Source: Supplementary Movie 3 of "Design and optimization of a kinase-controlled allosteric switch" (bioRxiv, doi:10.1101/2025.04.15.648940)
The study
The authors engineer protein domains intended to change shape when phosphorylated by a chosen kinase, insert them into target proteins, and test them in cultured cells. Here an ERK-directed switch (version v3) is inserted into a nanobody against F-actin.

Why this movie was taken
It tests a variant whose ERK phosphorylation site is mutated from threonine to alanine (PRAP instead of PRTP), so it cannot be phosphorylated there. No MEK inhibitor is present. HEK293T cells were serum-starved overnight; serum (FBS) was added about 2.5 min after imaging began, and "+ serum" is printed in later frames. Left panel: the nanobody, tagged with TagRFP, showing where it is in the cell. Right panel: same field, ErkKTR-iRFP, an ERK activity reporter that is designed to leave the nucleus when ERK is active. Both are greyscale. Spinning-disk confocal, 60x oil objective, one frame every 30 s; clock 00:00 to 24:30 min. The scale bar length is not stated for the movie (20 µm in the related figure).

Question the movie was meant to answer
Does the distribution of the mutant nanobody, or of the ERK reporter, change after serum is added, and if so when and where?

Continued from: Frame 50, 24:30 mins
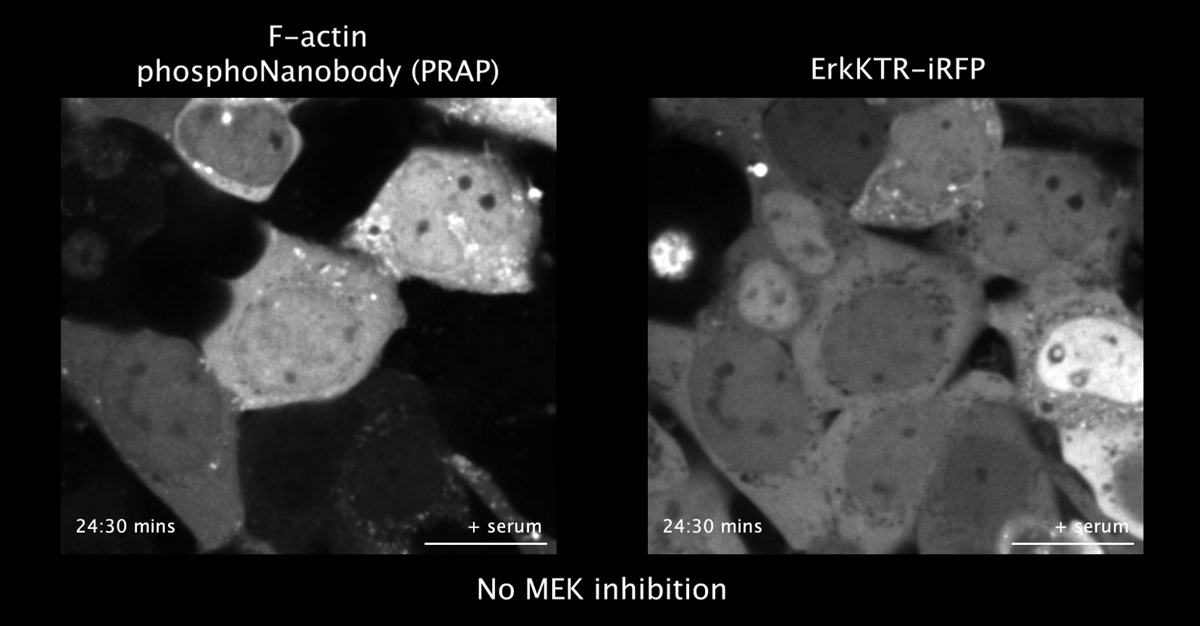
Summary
Serum growth factors activate ERK through Ras, Raf and MEK; active ERK phosphorylates ErkKTR and drives it out of the nucleus. The PRAP nanobody lacks the switch's phosphate acceptor, so the same ERK pulse should leave it unmoved. Before serum, it fills nucleus and cytoplasm in the central and upper cells, while ErkKTR ranges from near-even to strongly nuclear. Serum arrives at 02:30. Cells contract from 03:00 and bleb by 06:00, probably through RhoA and myosin. ErkKTR begins leaving nuclei at about 05:00 and is clearly excluded in many cells by 07:30; the central nucleus empties more slowly, passing its cytoplasm at about 07:30 and reaching its lowest at 12:00–13:30. The brightest ErkKTR cell re-imports its reporter from about 09:00 and is strongly nuclear by 17:00. The upper cell returns to near-even, but the central, lower-left and lower cells end with nuclei at about 0.75–0.85 of their cytoplasm, so shut-off differs between neighbours. Contraction meanwhile relaxes and margins smooth. The nanobody's diffuse pool persists in the well-labelled cells; only its bright bodies and the cell shapes rearrange.

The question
ErkKTR changes; the mutant nanobody's overall distribution does not. The reporter moves from nucleus to cytoplasm from about 2.5 min after serum, within 5–6 min in most cells and up to 10 min in the central one, then partly reverses. Compare 00:00, 06:00 and 13:30 in the central cell: its nucleus loses ErkKTR yet keeps the nanobody (nucleus-to-cytoplasm ratio near 1 throughout), without a continuous cortical rim. The frames at 20:30 and 24:30 agree. The movie answers this clearly for the well-labelled central and upper cells, less so elsewhere. The upper-left cell's cytoplasmic crescent, already present at 00:00, looks sharper late. The lower-left cell's nanobody goes from mildly nuclear to even as the cell contracts. The very dim lower cell ends with a darker nucleus. Shape, focus or stray light could explain these. The paper's PRTP movie, also without MEK inhibitor, supplies the matched positive: its nanobody forms bright cortical rims by about 05:00–05:30, as ErkKTR starts to leave nuclei. Together they support the phosphosite as the cause. PRTP nuclei are already nanobody-poor before serum, however, so the two versions do not start alike, and intact F-actin binding by PRAP is not shown.

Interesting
First, neighbouring cells keep different ERK time courses in the same serum: one fully reverses, the central cell responds slowly and stays partly on, the lower-left cell recovers and then excludes ErkKTR again after 18:30, and a small neighbour keeps ErkKTR nuclear. Such heterogeneity is known from other reporter-expressing cells (PMC8977056). Feedback, phosphatases or reporter load could explain it. I am confident of the differences, not the cause. Tracking many cells against reporter level, with MEK inhibitor added late, would test it.

Second, contraction starts within about 30 s, before visible ErkKTR export. In the paper's two MEK-inhibited movies cells also pull in and bleb from about 03:00 while ErkKTR stays nuclear, so this arm does not need MEK. A parallel RhoA–ROCK route is probable, but medium addition may disturb cells too. ROCK inhibition and a serum-free addition would separate these.

Third, the mutant nanobody is not wholly diffuse: process tips, the upper cell's left clump and a band along a lower-right process hold more of it than ErkKTR predicts, and the tip and band are there before serum. The streak in the upper cell's nuclear cleft changes from strands to granules and back. These could be aggregates, vesicles or residual actin binding; I am unsure which. Lysosome and F-actin co-labelling, z-stacks and FRAP would distinguish them.

